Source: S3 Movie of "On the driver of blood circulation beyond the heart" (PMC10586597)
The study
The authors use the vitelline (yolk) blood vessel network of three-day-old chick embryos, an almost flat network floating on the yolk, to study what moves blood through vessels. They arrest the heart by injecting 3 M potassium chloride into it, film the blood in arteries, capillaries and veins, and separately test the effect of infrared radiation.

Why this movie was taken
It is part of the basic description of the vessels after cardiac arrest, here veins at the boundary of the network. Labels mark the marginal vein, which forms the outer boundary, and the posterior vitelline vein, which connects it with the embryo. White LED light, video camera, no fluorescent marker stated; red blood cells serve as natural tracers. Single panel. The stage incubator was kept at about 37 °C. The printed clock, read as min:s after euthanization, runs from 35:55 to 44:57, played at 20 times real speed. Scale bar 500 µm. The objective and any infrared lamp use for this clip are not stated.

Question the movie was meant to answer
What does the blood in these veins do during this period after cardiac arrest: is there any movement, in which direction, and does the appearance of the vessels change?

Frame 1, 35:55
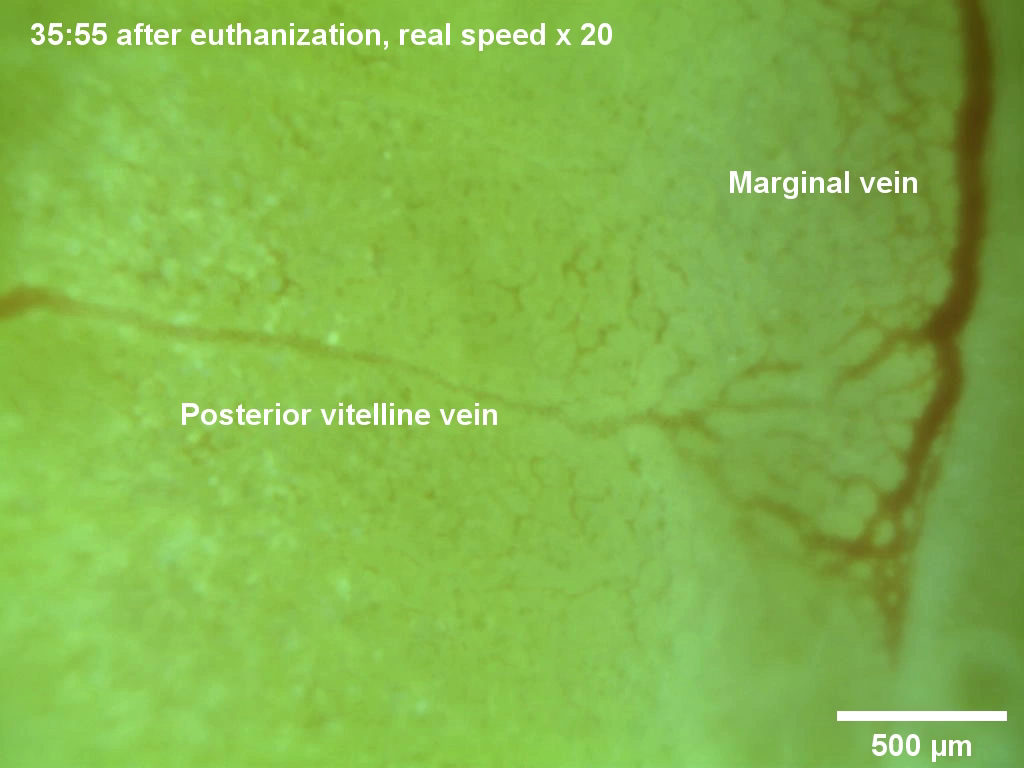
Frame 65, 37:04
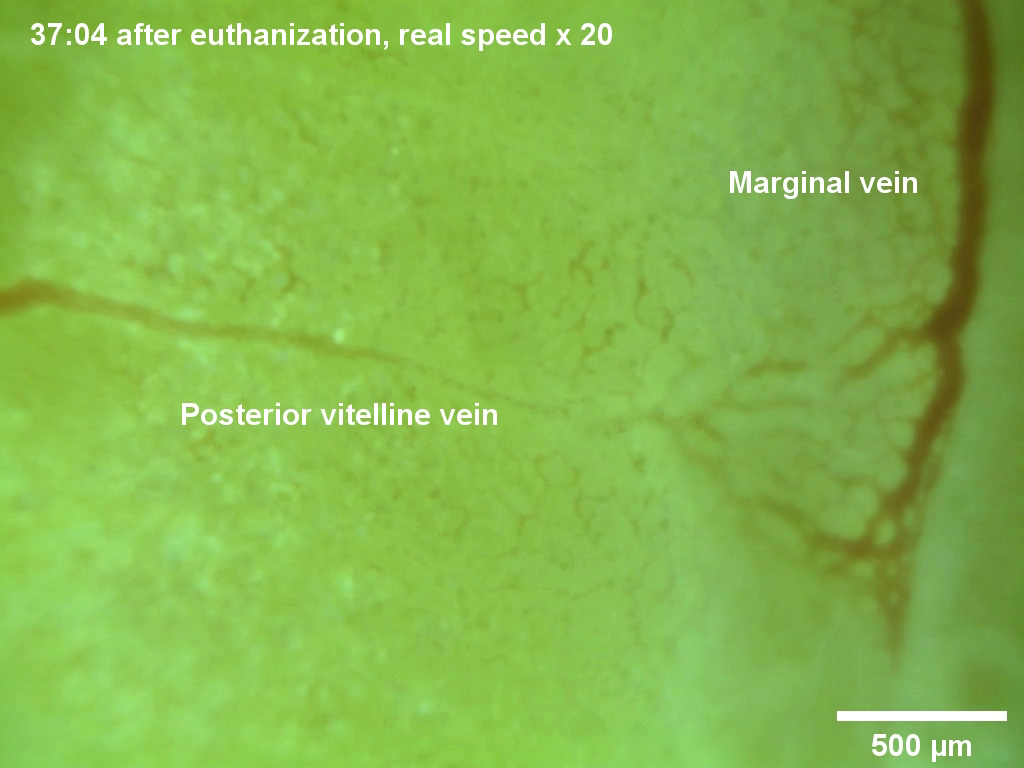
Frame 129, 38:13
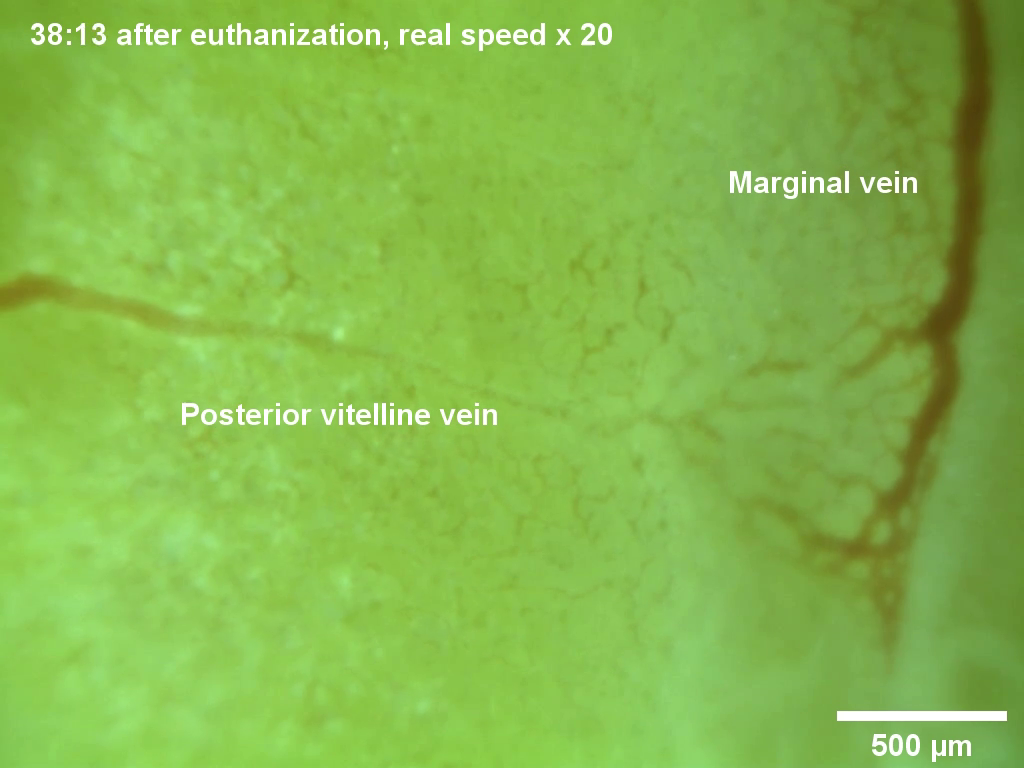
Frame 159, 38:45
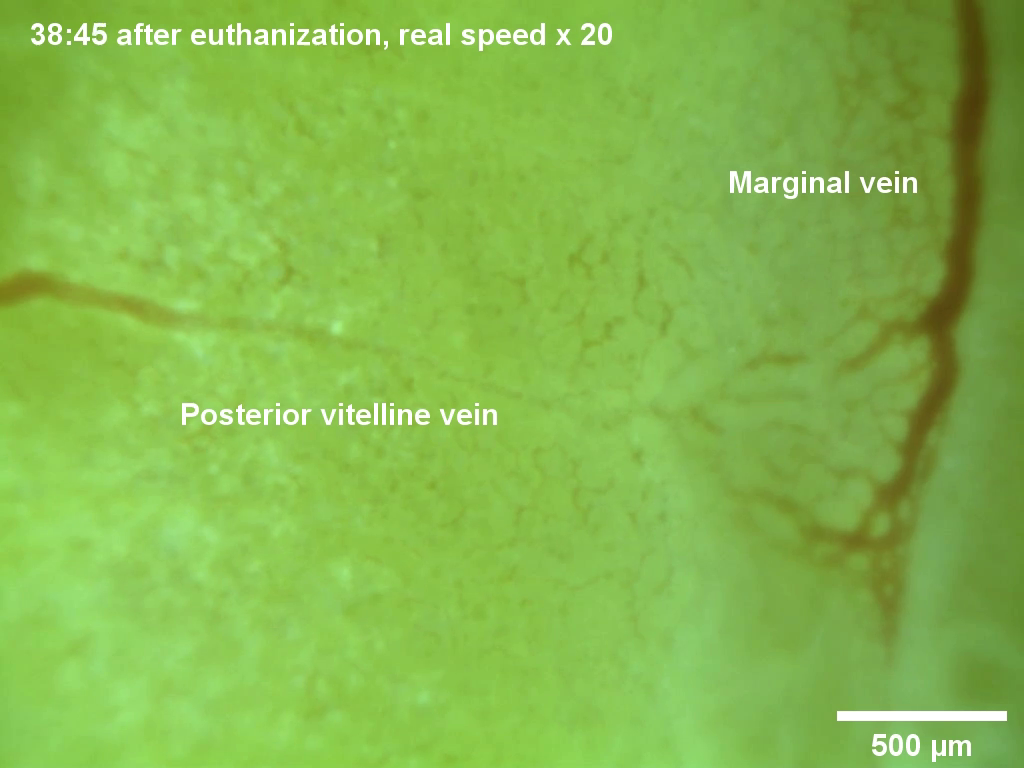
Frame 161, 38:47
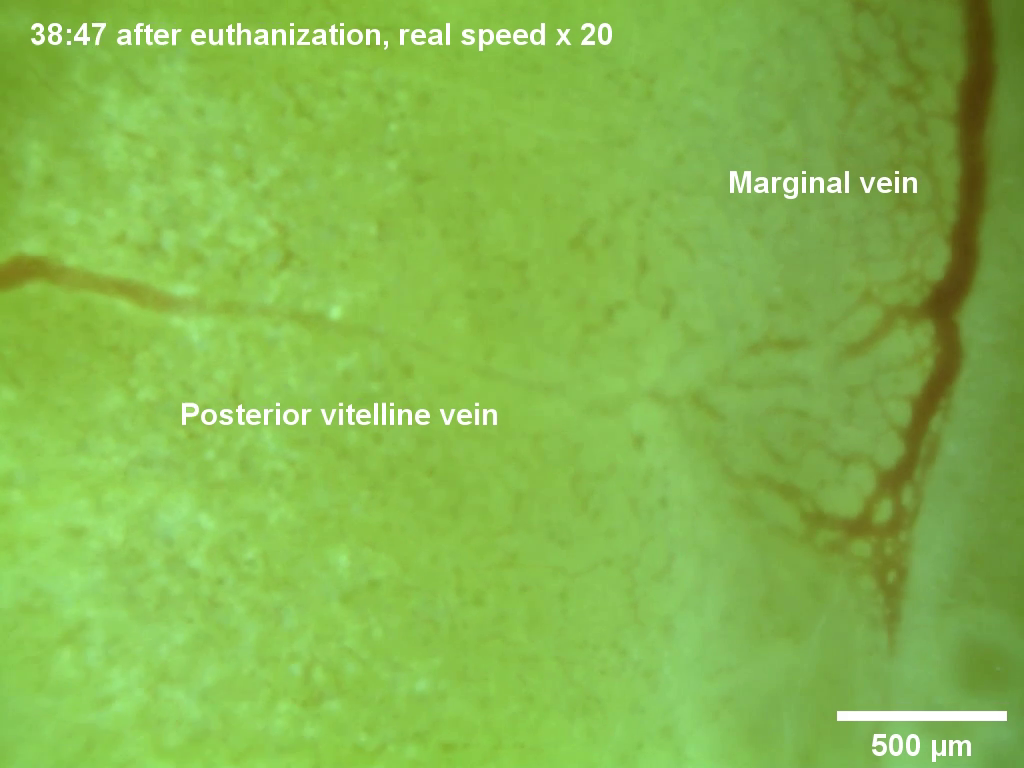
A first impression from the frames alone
Supply rootlet appears to speed up while the vein it feeds slows. Speeds in the notes for the long rootlet rise from about 5-7 µm/s before 38:55 to about 10-12 µm/s after 42:50, with scatter. Speed near the confluence stays at roughly 11-19 µm/s, while the middle of the vein falls from about 15-16 to about 3-4 µm/s. The summary gave only a range and did not mention these opposite trends. Inference: a decaying residual pressure or wall recoil would not simply produce faster inflow 45 minutes after arrest. Lower viscosity as the stream loses cells, narrowing of the rootlet, redistribution of flow among rootlets, or a local drive could. The speeds come from cell patterns, so the changing density of tracers could bias them.

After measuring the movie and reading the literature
One feeder speeds up while others fade
About 40 minutes after a chick embryo's heart was stopped, blood cells in one of three measured feeder vessels roughly doubled in speed while another feeder lost its moving cells and the vein downstream slowed, which may be leftover flow being re-routed, though the cause was not tested.

What could not be tested comes first: the cause. There is no intervention, pressure or true lumen measurement, and the flow balance could not be closed.

What is seen is solid for one embryo. Over half an hour after cardiac arrest, cells trickle from the marginal vein through small rootlets into the posterior vitelline vein. After removing membrane drift region by region and following vessel paths, one of three measured rootlets, the long one, goes from about 6-8 to 13-15 µm/s, while mid-vein cells fall from about 19 to 5 µm/s. The method recovers known speeds in synthetic stripes and finds nothing in shuffled frames. The rise persists among equally contrasted clumps and for dark, bright, fine and coarse patterns, so the first reader's own refutation test does not hold.

The other two rootlets behave differently. The upper one stays near 4 µm/s. A third tributary carried dense cells at first, then only isolated clumps, and was near background by frames 252-336. Confluence speed changed little until the last block, while its moving stream narrowed from about 55 to 25 µm.

Redistribution of weak residual flow, plus narrowing, is the best fit, at about 50%. Several measurements count against it. The tributary's largest loss came by frames 42-84, but the rootlet rose only after about frame 168. The tributary's last clumps still moved, so it may have emptied without stopping. The second rise near frame 400 has no partner. The upper rootlet gained nothing, and the upstream half of the long rootlet did not narrow. Dilution is a live rival because density and time fall together.

The vein probably slows because cells pack into a still column extending upstream, with clumps sticking in mid vein. One mid-vein stretch was fast again at the end, and sticking cells may move slower than plasma.

In the one other movie measured, S4, two of six feeder segments sped up, two stopped, one slowed and one was irregular; feeder B rose from 13 to 28-31 µm/s as feeder A, joining it, fell from 51 to nil. No error bars were made there.

In the parts read, the paper reports persistent flow, a shrinking stream and partial capillary closure, but not feeder speeds. Opposite changes in neighbouring channels are known in pressure-driven networks (PMC7571285). So faster cells in one feeder do not by themselves argue against residual pressure; redistribution and narrowing, on the first reader's list, fit best, and a local drive is neither shown nor excluded.

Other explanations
(1) Cell dilution lowering apparent viscosity. For: the rootlet pales (169 to 183) and speed correlates with density (rho -0.70). Against: no density effect once time is in the regression (but the two are collinear, rho -0.60), and the upper rootlet pales too (contrast 13.9 to 7.7) at constant speed. About 17%.
(2) Narrowing of the rootlet at constant or falling flow. For: downstream stream 40 to 22 µm, so v·w² falls there (about 12,000 to 6,400). Against: upstream half doubles in speed at constant stream width. About 13%.
(3) Local wall or surface drive, as the authors propose. No test here supports or excludes it; one rootlet rises, one is flat, one empties in the same bed. About 10%.
(4) Tracking bias, drift or clump selection. Registered kymographs, equal-contrast test and synthetic controls speak against; about 5%.
(5) Unstated change of heat or IR; lamp use is not stated. Would be expected to act on all rootlets; about 5%.
Late mid-vein speeds may be biased low by adhering clumps (steeper streaks coexist with slow ones), so plasma may slow less than cells.

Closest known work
Nearest opened: PMC7571285 (passages): pressure-driven artificial network, where changing one channel's diameter raised speed in one nearby channel (+23%) and lowered it in another (-13%). Same: opposite speed changes in neighbouring channels from a local resistance change. Different: in vitro, external pressure, dilation rather than emptying. What is left as new: the feeder-level observation in arrested chick yolk-sac veins.
PMC10586597 (source, opened): same movie; persistent flow, shrinking stream, partial capillary closure; no rootlet speeds.
Not opened, abstracts only: PMC6750893 (red cells redistribute flow at brain capillary bifurcations), PMC10581236 (induced capillary stalls), PMC2866318 (vitelline artery ligation in chick).
Searches in checks found no report of feeder redistribution after cardiac arrest in yolk-sac veins.

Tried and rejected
Global registration alone (regions stretch differently). First path for the third tributary lay beside the vessel; re-traced in a check. Upstream mid-vein values (midv_a) discarded because the white label contaminates them. Variable lag sets in a check bias fast short segments upward; fixed lags used in a check. Volume balance not closed: v·w² falls from confluence to mid vein late, but moving-stream width is not lumen width, so no fluid loss is claimed. An earlier 70% for redistribution was lowered to 50% because the tributary's main loss of signal precedes the rootlet rise by about 100 frames and its last clumps still moved.

